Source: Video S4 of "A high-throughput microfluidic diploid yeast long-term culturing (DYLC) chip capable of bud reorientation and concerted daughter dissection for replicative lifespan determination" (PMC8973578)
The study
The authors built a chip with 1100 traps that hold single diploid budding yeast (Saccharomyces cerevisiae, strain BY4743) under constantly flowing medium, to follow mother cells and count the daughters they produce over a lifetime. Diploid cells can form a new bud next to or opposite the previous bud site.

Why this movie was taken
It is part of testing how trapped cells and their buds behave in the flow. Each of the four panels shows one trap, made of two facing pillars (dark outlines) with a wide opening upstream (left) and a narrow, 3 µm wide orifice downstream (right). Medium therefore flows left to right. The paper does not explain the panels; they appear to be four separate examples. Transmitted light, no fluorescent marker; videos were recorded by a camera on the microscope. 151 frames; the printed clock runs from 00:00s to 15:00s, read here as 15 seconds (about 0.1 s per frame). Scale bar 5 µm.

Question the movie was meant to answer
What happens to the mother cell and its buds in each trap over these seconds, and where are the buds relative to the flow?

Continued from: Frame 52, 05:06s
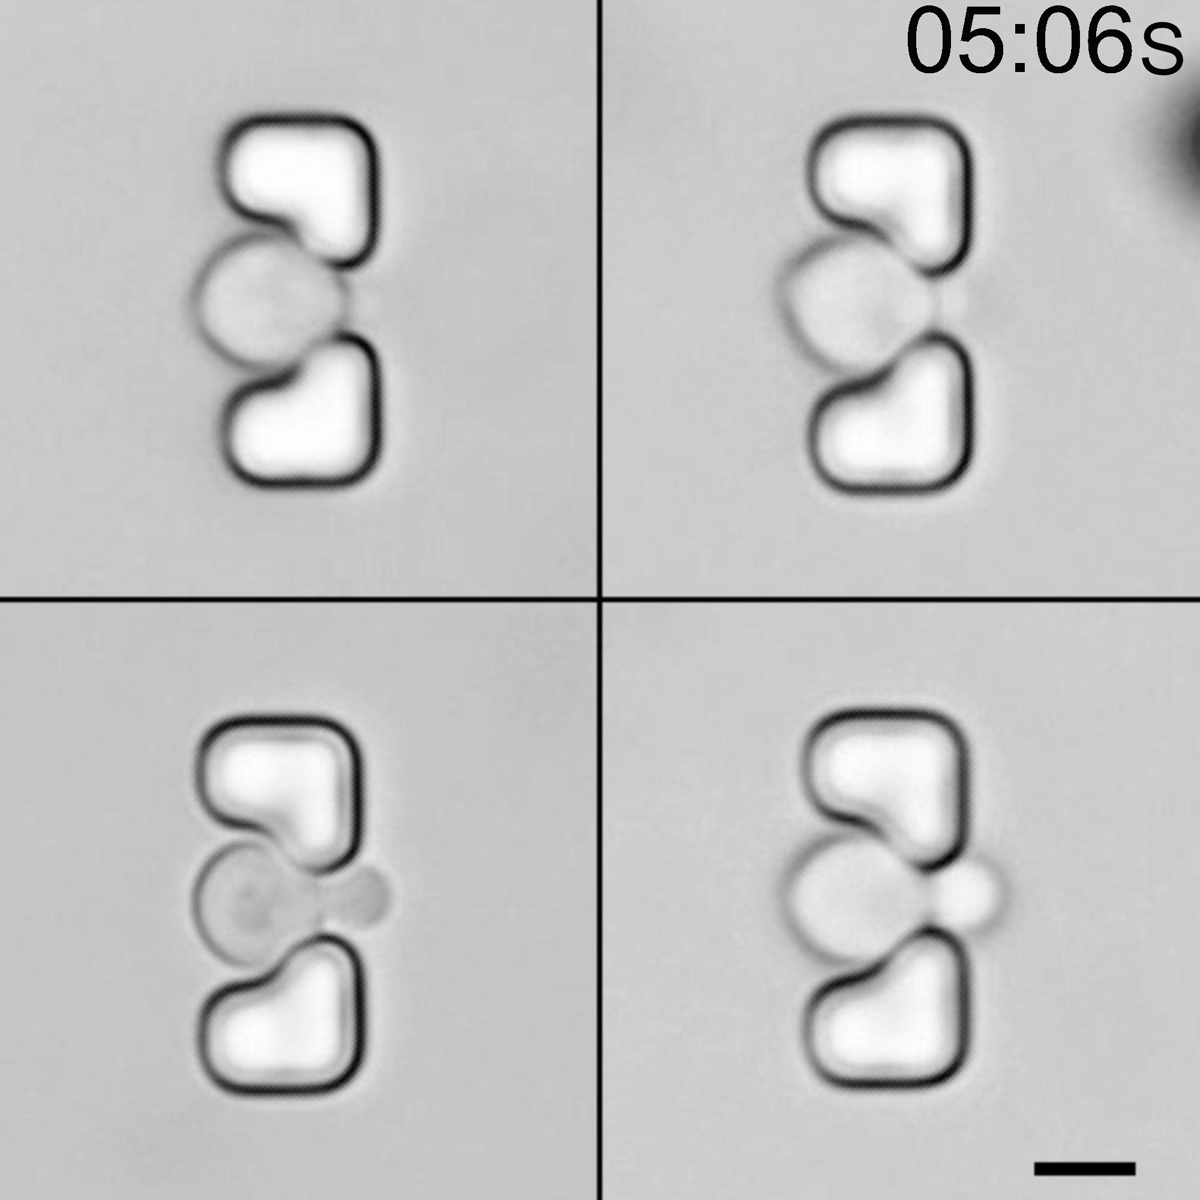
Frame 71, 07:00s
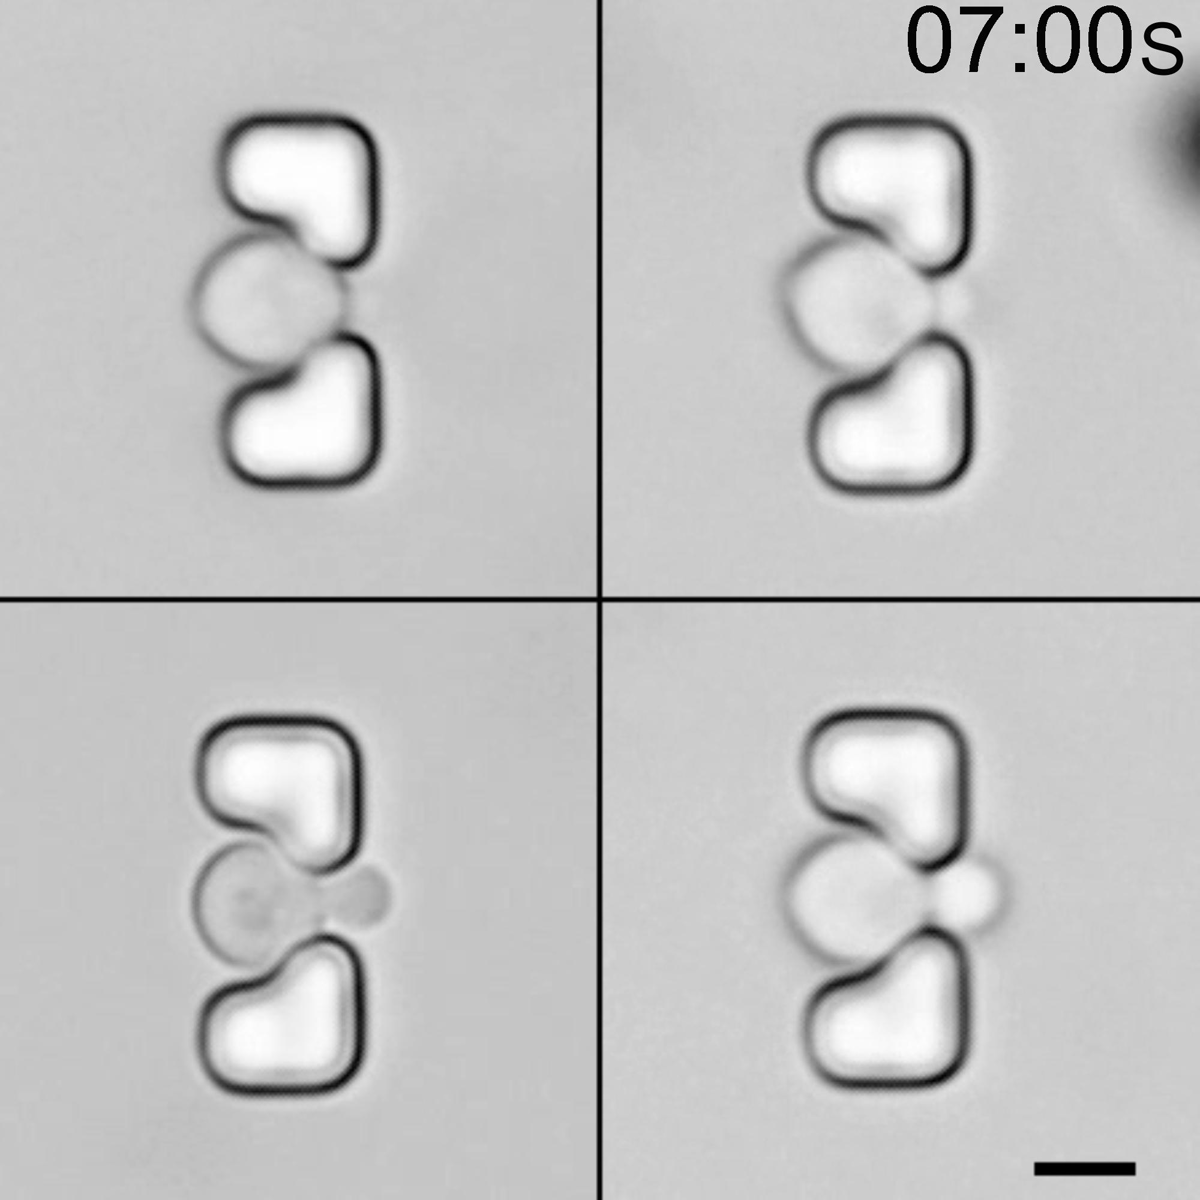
All four mothers stay seated with their buds on the downstream side, but the upper-right bud sways. The pale spot just past her tip repeatedly brightens and fades, returning every few tenths of a second, while neither lower bud varies at all, so this is not a flickering lamp. A bud swinging toward and away from the focal plane would do this, and in a companion movie from the same chip a small bud labelled as swaying behaves the same way. Her blunt upstream point stays, as expected if she is settled in her new orientation and only rocks about it.

The upper-left mother is steady, and the faint spot beyond her tip, probably her small bud out of focus, is constant.

Both lower buds, about 3 µm across, remain in line with the flow and neither swings nor separates. At about a tenth of their mothers' volume or less, they are probably still growing and joined through open necks, a stronger link than the residual septum inferred for the lost daughters. They fill the 3 µm orifice and so may be wedged, whereas a 1.5 µm bud has room to move.

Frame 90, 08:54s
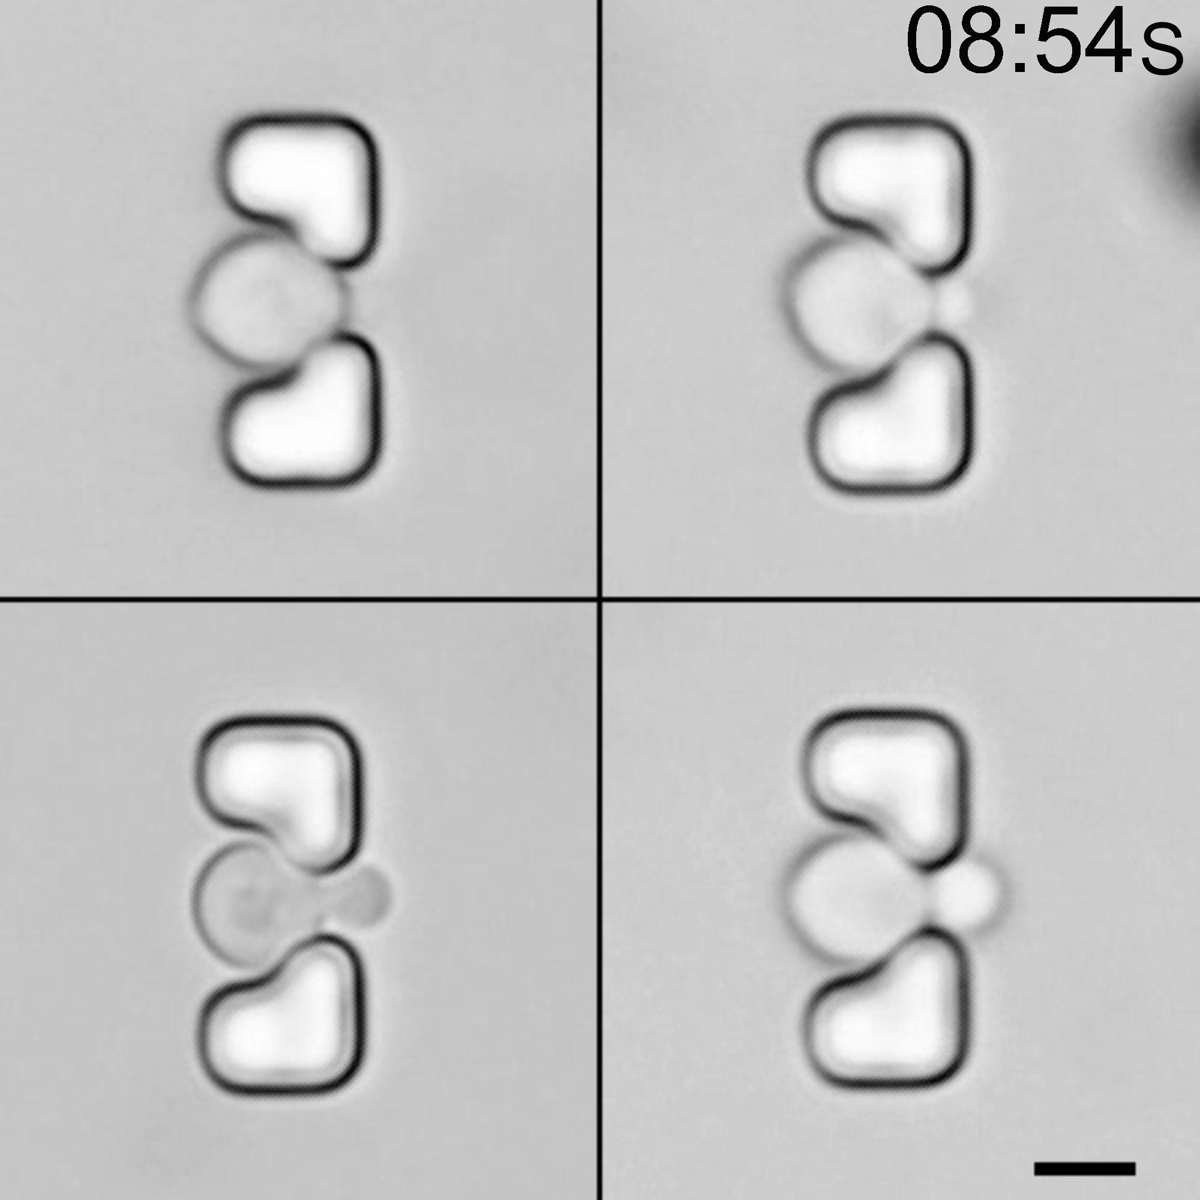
The upper-left mother begins to stir near the end, while the other mothers keep their orientations. The spot beyond her tip, steady until about 08:15, starts to brighten and darken slightly from frame to frame, and her upstream edge moves by 0.1 to 0.2 µm. A small rock in the seat that tilts her bud through the focal plane explains both; a new bud on her upstream side would show a neck and could not come and go in tenths of a second.

The upper-right bud goes on swaying, its brightness rising and falling over the same range as before, without enlarging. Its mother keeps her blunt upstream point. Rotation is finished there, but drag has not locked the small bud in place.

Both lower buds keep their places in line with the flow. Neither bends at its neck, separates or enlarges, as expected for larger buds seated in the orifice and joined to their mothers by a wall-reinforced neck.

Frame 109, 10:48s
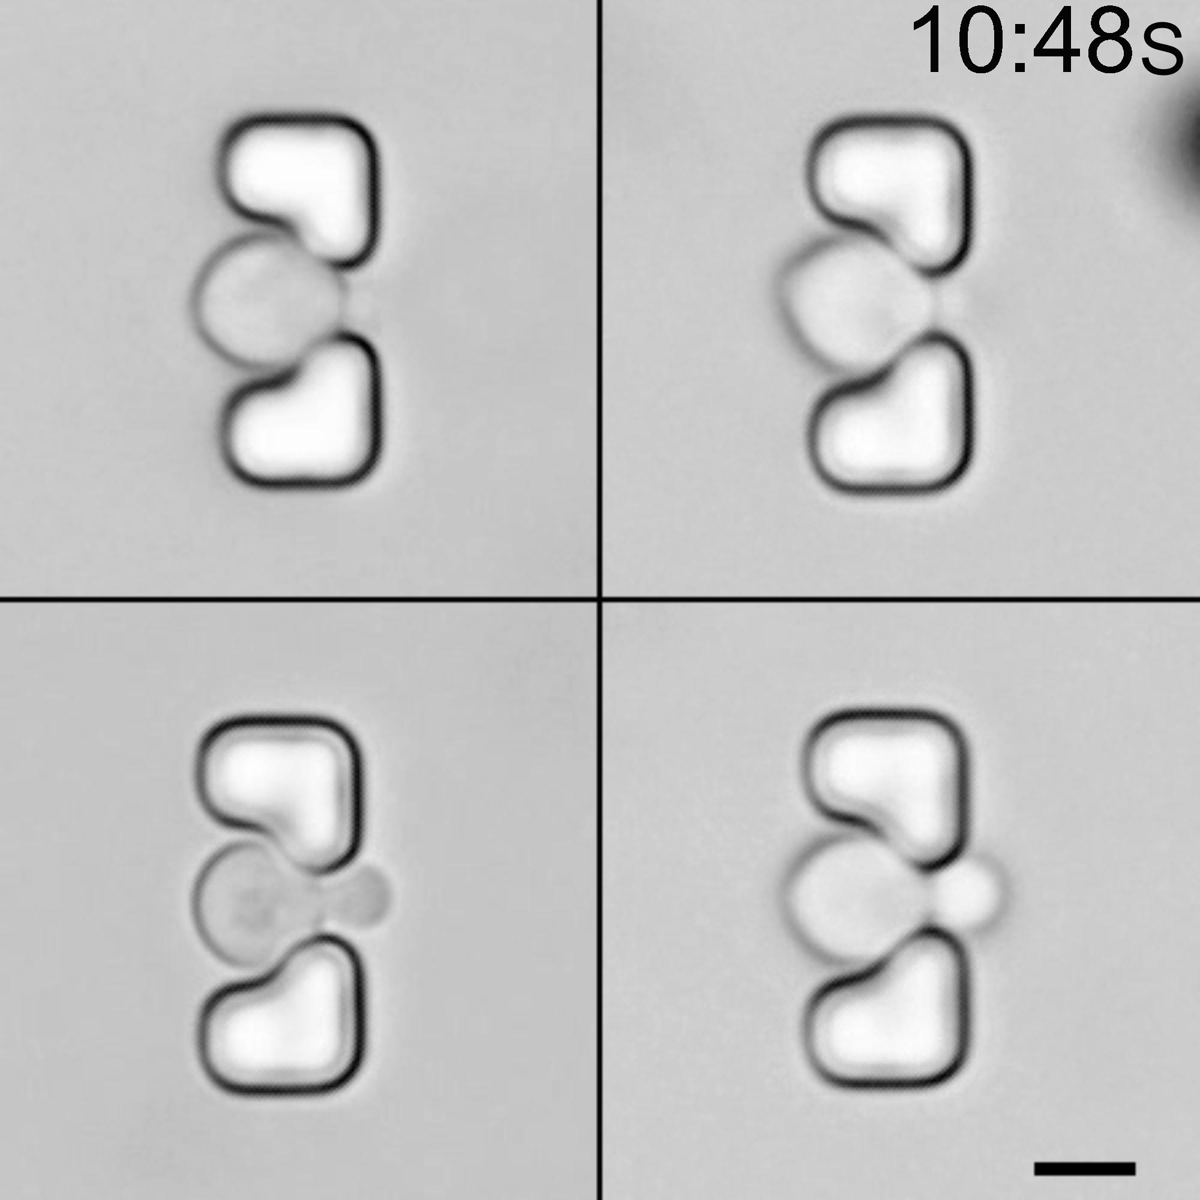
The upper-left mother now sways clearly, joining the upper-right one, while the two mothers with larger buds stay fixed. Her downstream spot swings between bright and faint within a frame or two, about twice as strongly as before, and her upstream edge alternates between slightly angular and round by up to about 0.25 µm. Both reverse repeatedly, so the earlier small extension was not growth. The spot is most likely her small bud moving through focus as she rocks; light bent by the cell's tip alone would look similar in one frame, but a companion movie shows an identifiable swaying bud flashing in just this way.

The upper-right bud also keeps swaying, now with slower swings at times, and her upstream point sharpens and softens with them.

Both lower buds stay attached downstream without measurable growth or swing, and their mothers' interiors look unchanged. The flow therefore holds all four cells equally but locks the orientation of only the two whose buds fill the orifice.

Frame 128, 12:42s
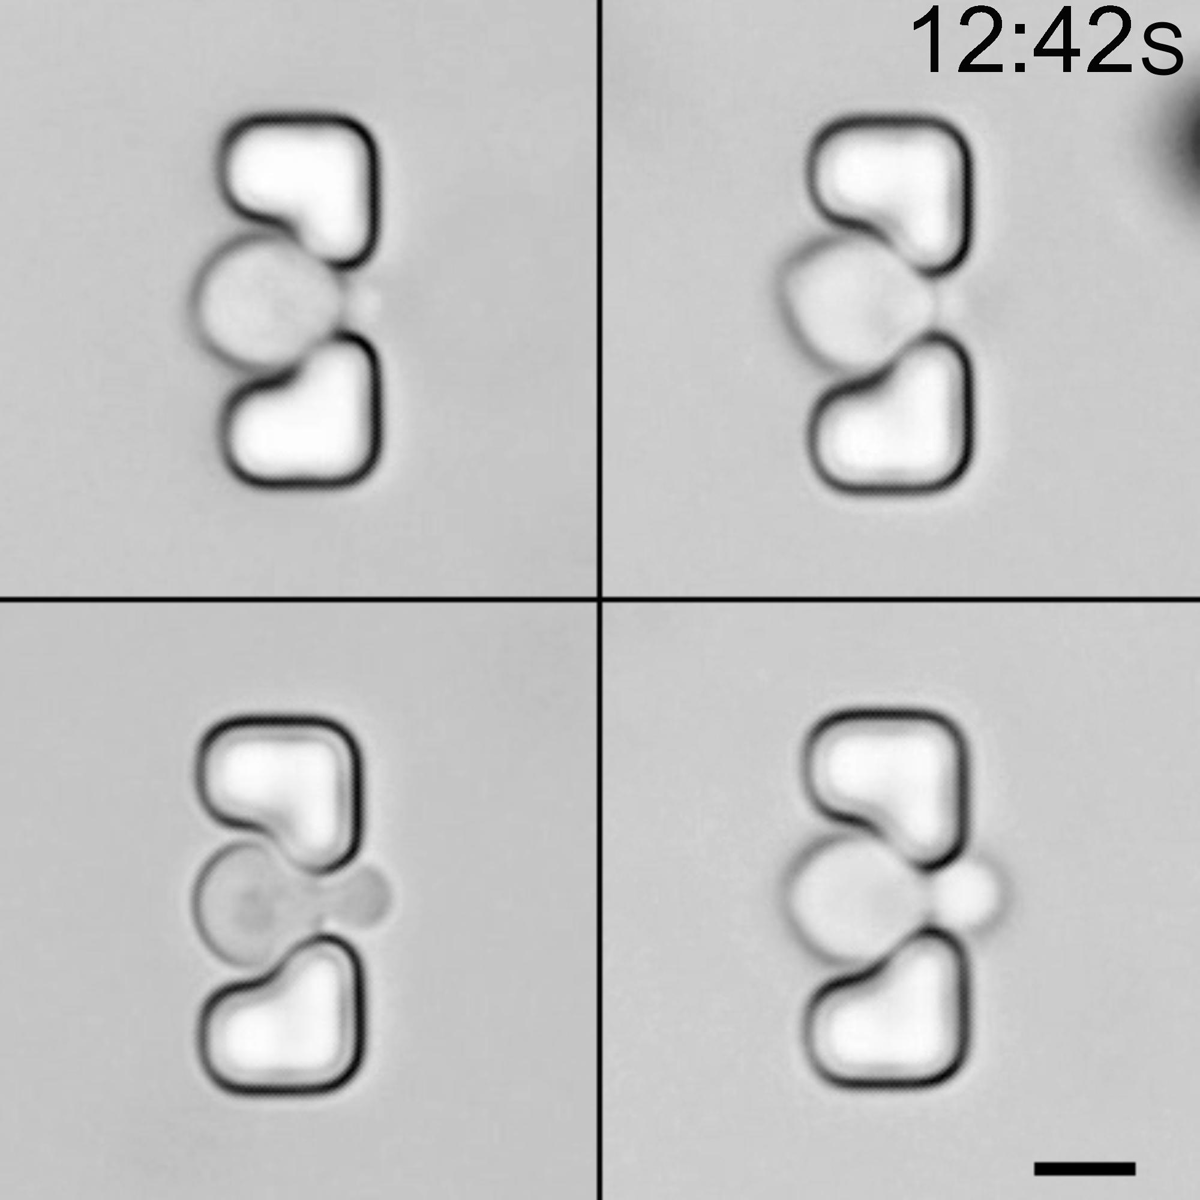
The upper-left mother sways harder, rocking back and forth every few tenths of a second rather than holding one pose. Her upstream side turns blunt-pointed and round again many times in these two seconds, moving by up to about 0.35 µm, and the spot beyond her tip switches between bright and faint or dark. The spot is often brightest when she is round and weak when she is pointed, though not strictly, as expected if one tilt moves her pole and her small downstream bud through focus together. A growing bud would not retract, so this is mechanical: drag holds her in the pocket, but a bud of about 1.5 µm leaves room in a 3 µm orifice.

Her swings have grown over several seconds although nothing about her bud visibly changed. Her seat may have loosened, or a small shift in position may have exposed the bud to less steady flow.

The upper-right bud also sways, in slower swings for much of the interval. Both lower mothers stay fixed, with their buds downstream, attached and no larger. A bud wide enough to fill the orifice may act as a key that stops rolling, though four cells cannot establish this.

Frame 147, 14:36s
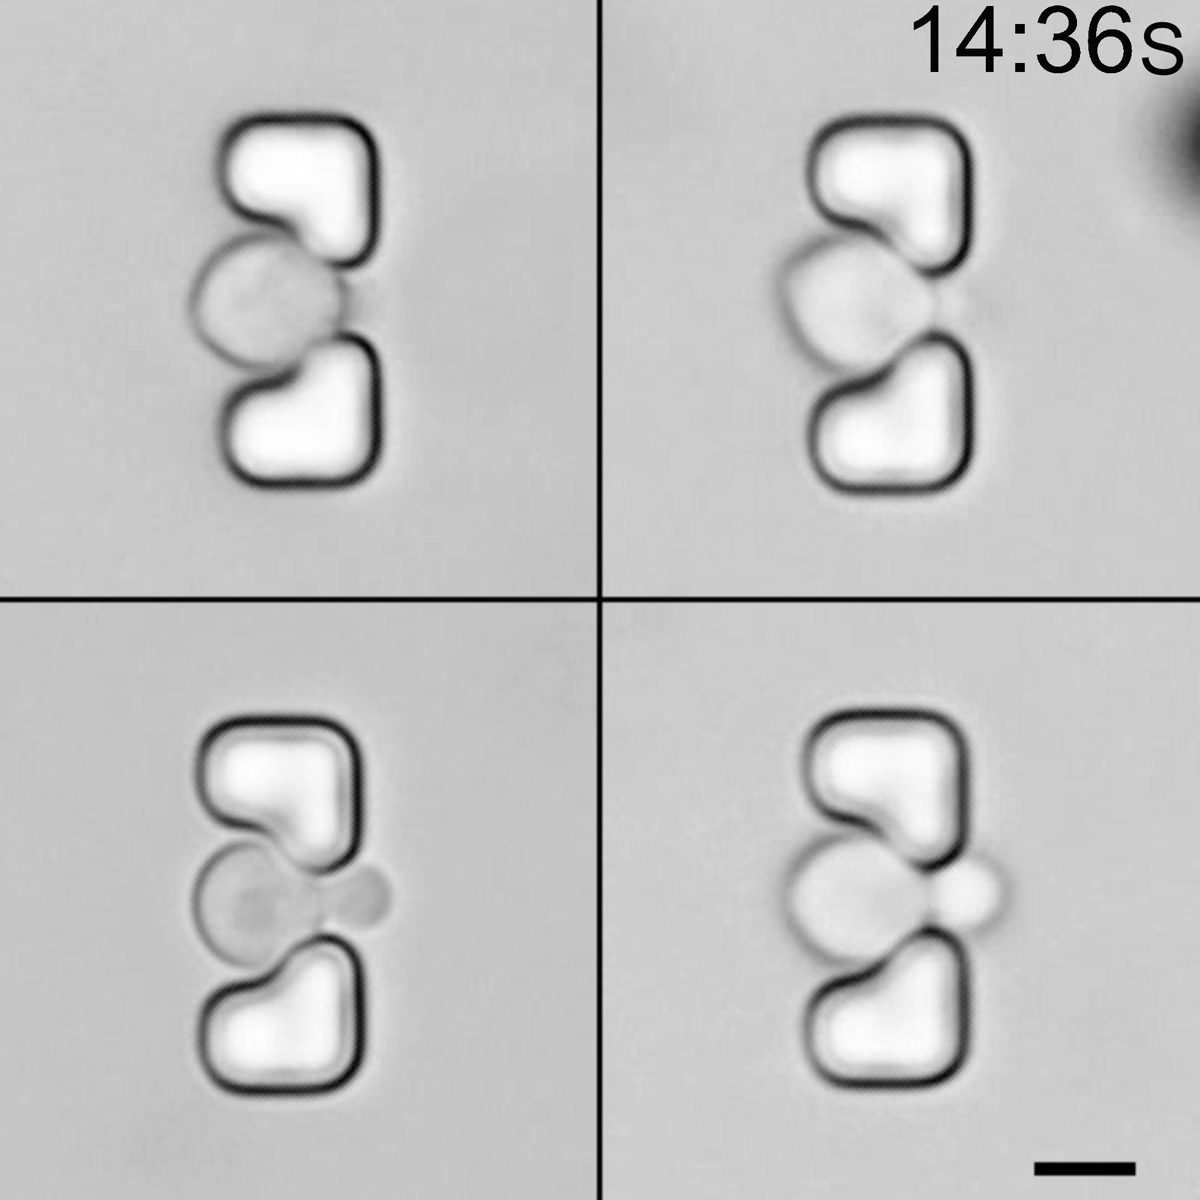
The upper-left mother keeps swaying, with one pause that shows her bud best. From about 13:42 to 14:24 she sits nearly still, rounded upstream, and a bright round body about 1.5 µm across stays clear just past the orifice, matching in size the bud she carried upstream before losing her daughter. This makes a real bud more likely than light bent by her tip. She then swings again: by 14:30 her upstream side is blunt-pointed and the bud has dropped out of focus, and at 14:36 her downstream edge is sharply outlined. Drag and the pillars hold her throughout.

The upper-right bud sways too, often changing brightness from one frame to the next, while her blunt upstream point stays.

Both lower buds remain attached, in line with the flow, and shift by no more than about 0.05 µm relative to 05:06. Buds in this chip lengthen by roughly a micrometre in ten minutes when growing well, so their constancy fits a clock that counts seconds and a movie about mechanics, not growth.

